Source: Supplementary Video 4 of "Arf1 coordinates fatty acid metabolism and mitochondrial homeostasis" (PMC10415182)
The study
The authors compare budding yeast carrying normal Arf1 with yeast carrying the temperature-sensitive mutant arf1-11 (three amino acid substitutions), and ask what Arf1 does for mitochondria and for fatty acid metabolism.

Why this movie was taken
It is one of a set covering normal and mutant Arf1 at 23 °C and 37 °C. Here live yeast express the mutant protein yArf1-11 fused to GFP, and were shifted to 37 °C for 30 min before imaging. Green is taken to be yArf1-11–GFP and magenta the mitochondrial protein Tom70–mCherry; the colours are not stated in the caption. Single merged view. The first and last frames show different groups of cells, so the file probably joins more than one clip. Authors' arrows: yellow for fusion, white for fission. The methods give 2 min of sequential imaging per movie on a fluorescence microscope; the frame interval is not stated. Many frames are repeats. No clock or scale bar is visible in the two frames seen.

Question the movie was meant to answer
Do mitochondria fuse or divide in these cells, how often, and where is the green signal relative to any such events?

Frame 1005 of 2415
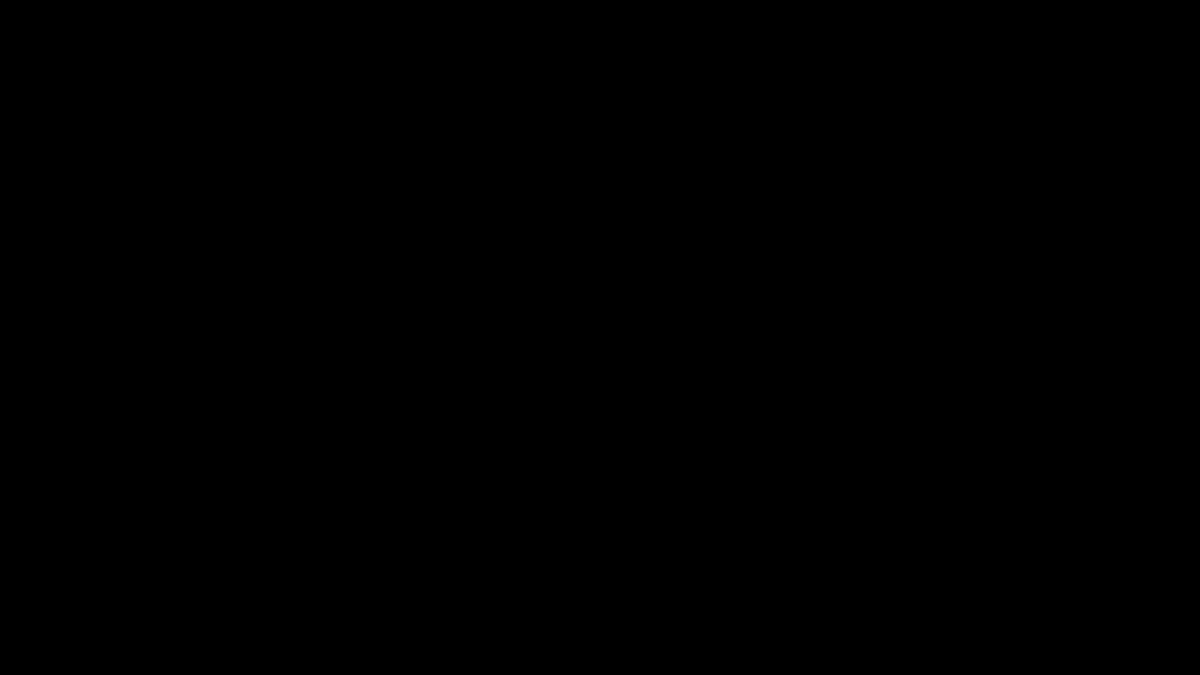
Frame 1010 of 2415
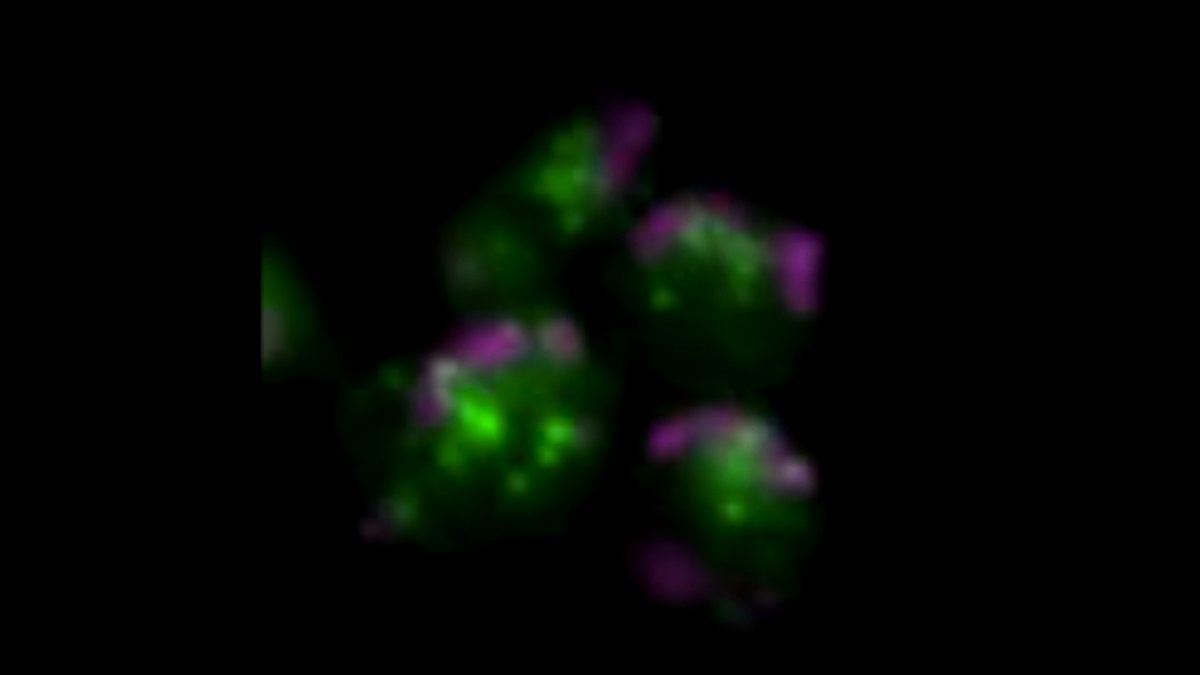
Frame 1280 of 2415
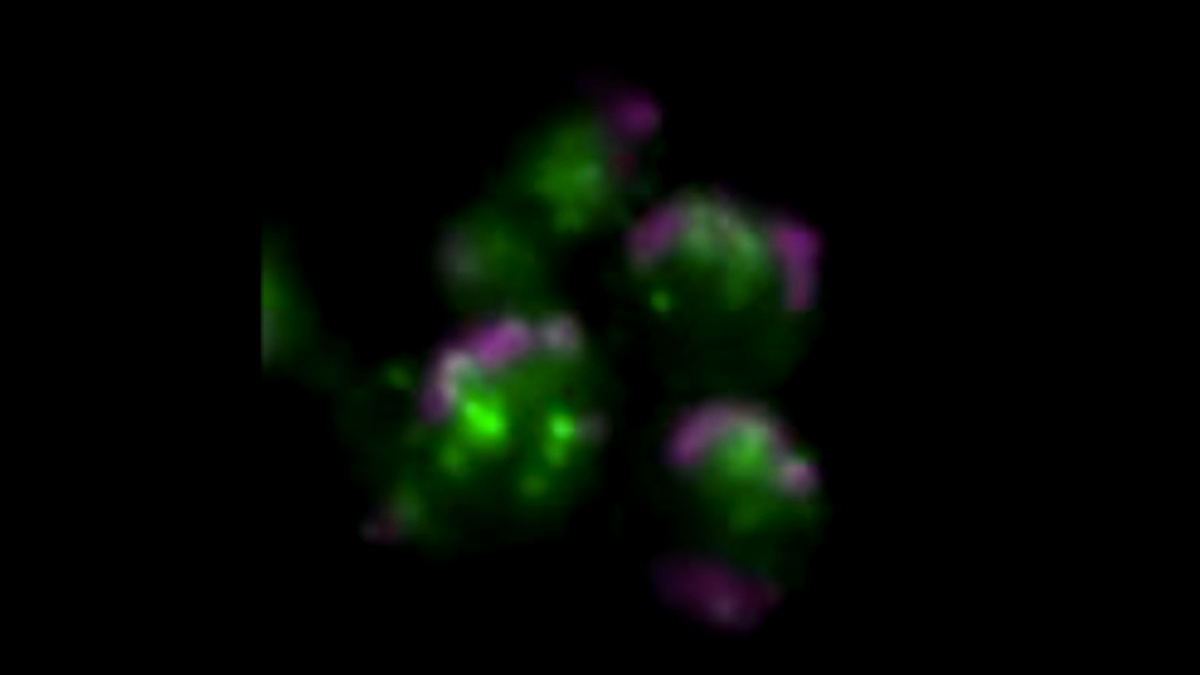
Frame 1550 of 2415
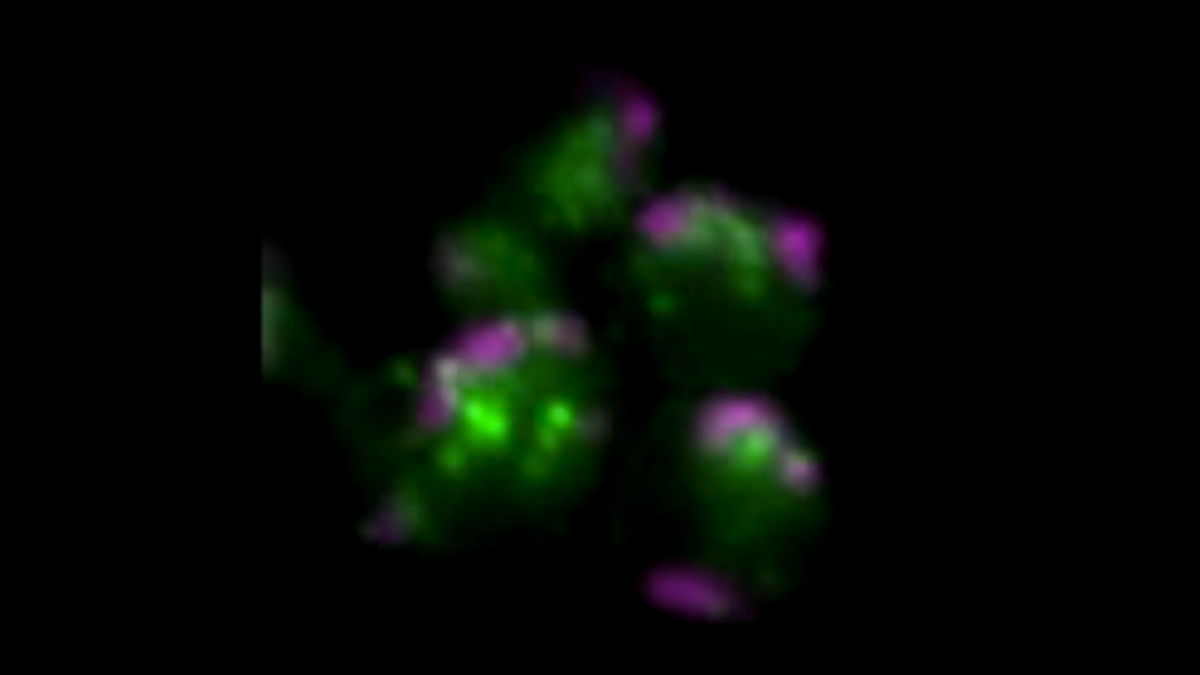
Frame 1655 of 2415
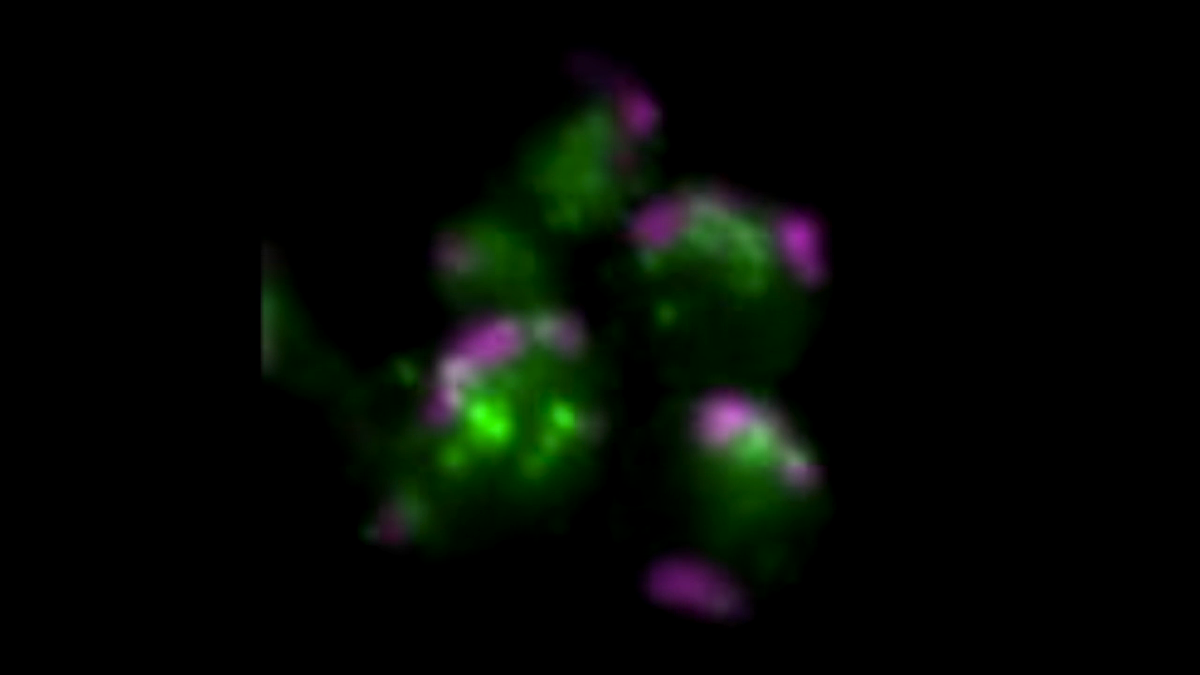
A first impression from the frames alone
Arf1-11 puncta keep their pattern too long for ordinary Golgi turnover: lipid droplets are an untested identity. Seen: the central cell's patches and smaller puncta keep almost the same constellation and relative brightness from 1010 to 1655, next to mitochondria. The first recording's cluster is similarly stable. Established: yeast Golgi cisternae are scattered, mobile and mature over roughly minutes, so their Arf1 pattern should change; Arf1/COPI can act on lipid droplets, which contact mitochondria and store fatty acids. Inference: some patches may be lipid droplets or droplet contact sites, which the notes do not list and which would connect the signal to the fatty-acid question. Aggregates and stalled Golgi remain possible, and the clip may be only about 2 min long.

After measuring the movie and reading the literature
Mutant Arf1 spots barely move; droplets already reported
In 9 of 12 warmed yeast cells filmed, most spots of mutant Arf1 stayed traceable for about a minute, against 1 of 9 cells with normal Arf1, and the source paper already identifies such spots mainly as fat-storage droplets.

No droplet or Golgi marker accompanies this movie, so what the spots are cannot be tested from it; only their behaviour can.

Arf1 normally sits on Golgi compartments, which in yeast are scattered, mobile and short-lived. The first reader saw that in cells with the heat-sensitive mutant, held at 37 °C, the green Arf1-11 spots keep their arrangement, and suggested that some are lipid droplets, an identity thought to be untested.

The persistence is real. The second clip has 44 distinct images covering about 2 min. In the central cell, 9 of 11 starting spots can be followed through every image. Over about 1 min, more than half the spots survive in 9 of 12 mutant cells, against 1 of 9 with normal Arf1 at 37 °C and 0 of 5 at 23 °C; pooled survival is 69%, 10% and 6%, with 0-2% by chance. Pattern correlation agrees on average: 0.83 against 0.53 at 37 °C. It is not universal: by tracking, three of the four cells measured in the reader's own clip are not persistent, the two measures disagree for two cells, and brightness is only roughly constant. Three clips per condition is a small sample.

Does stability point to droplets? Only weakly. Late Golgi compartments live a few minutes (PMC6703704), about as long as the clip, and when COPI is lost early Golgi cisternae freeze in place for over 400 s (PMC5047698). Mitochondria are also more static in the mutant than in normal cells (0.83 against 0.73 at 37 °C), so part of the effect may be general slowing.

The identity comes from the paper. It reports that at 37 °C Arf1-11 moves into puncta that are not Golgi, that these correspond to droplets by Erg6 co-localisation, and that immunogold lies on droplets and the droplet-ER interface, with droplets more numerous and clustered. It says the odd pattern was noticed in these movies. The reader's idea is probably right for most spots (about 70%), but it is a section heading, not an untested idea. Droplet and Golgi markers were used; photobleaching and Hsp104 were not found.

What I did not find plotted is the persistence itself. Its cause, whether anchoring at contacts, clustering or general slowing, is untested; an Erg6 time-lapse in both strains would help. C-terminal GFP abolished Arf1 function in another group's assay (PMC10402032). I rate this a confirmed observation, in most but not all cells, whose interpretation is already in the source paper.

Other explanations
1. Stalled Golgi cisternae, about 13%. For: when COPI is inactivated, yeast cis-Golgi cisternae keep their marker for over 400 s and their movement is severely restricted (PMC5047698), so immobility does not exclude Golgi. Against: the paper finds only a minor fraction of Arf1-11 at the Golgi; late (Sec7) cisternae were less affected in movement in that study.
2. General slowing of organelle movement in mutant cells, a contributor rather than an identity (about 50% that it contributes). For: mitochondria are also more static than in normal cells (0.83 v 0.73 at 37 °C, 0.54 at 23 °C); in the mutant green and mitochondria score the same; fusion/fission is reduced and ATP synthesis decreased (abstract). Against as sole cause: at 37 °C the gap between strains is larger in green (0.30) than in mitochondria (0.10). This is weak: in normal cells at 23 °C green and mitochondria score alike (0.54, 0.54), and I did not test the interaction.
3. Protein aggregates, about 9%. For: heat-sensitive mutant, bright spots. Against: membrane-fraction protein binds the Gga2 GAT probe and immunogold is on droplets and ER. No Hsp104 or photobleaching test found.
4. ER domains or ER exit sites, about 8%: the protein is on the ER at 23 °C; unresolved here.
5. Repeated frames, display scaling or drift: excluded as the main cause, since the same method gives low persistence in 13 of 14 normal cells and 3 of 12 mutant cells.

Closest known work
Nearest: PMC10415182 (opened, source): same experiment and the same proposed identity, shown with Erg6 and immunogold. Left as new: only the count of spot persistence (9 of 12 mutant against 1 of 14 normal cells), which I did not find plotted.
PMC5047698 (opened): COPI loss freezes early yeast Golgi cisternae; same immobility, different protein and organelle; weakens 'stable, so not Golgi'.
PMC6703704 (opened): mobile Sec7 compartments with a lifetime of a few minutes; a 2 min clip covers about one lifetime, so persistence alone is weak evidence against Golgi.
PMC10402032 (opened): C-terminal GFP abolishes Arf1 function in a complementation assay; Arf2-GFP and an Arf1-GTP probe peak 7-10 s before Sec7. Arf1-GFP may not report functional Arf1.
PMC3913038 (search abstract only): Arf1/COPI acts directly on lipid droplets.
PMC4758959 (search abstract only): COPI inactivation leaves an early Golgi protein in place.

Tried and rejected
Whole-field correlation without drift tolerance gave the same ranking but mixes cells, so was replaced by per-cell, shift-tolerant correlation and spot tracking with a random-start null. Video 3 was rejected as a matched control (other microscope, deconvolved, 20 images per pass, clip repeated). Video 12 has no green channel. Searches for a published measure of yeast droplet mobility and for stress-induced cytoplasm stiffening settled nothing. Brightness over time was not used because display intensity drifts. The argument that green is always more mobile than mitochondria in normal cells was dropped: it holds at 37 °C but not at 23 °C.

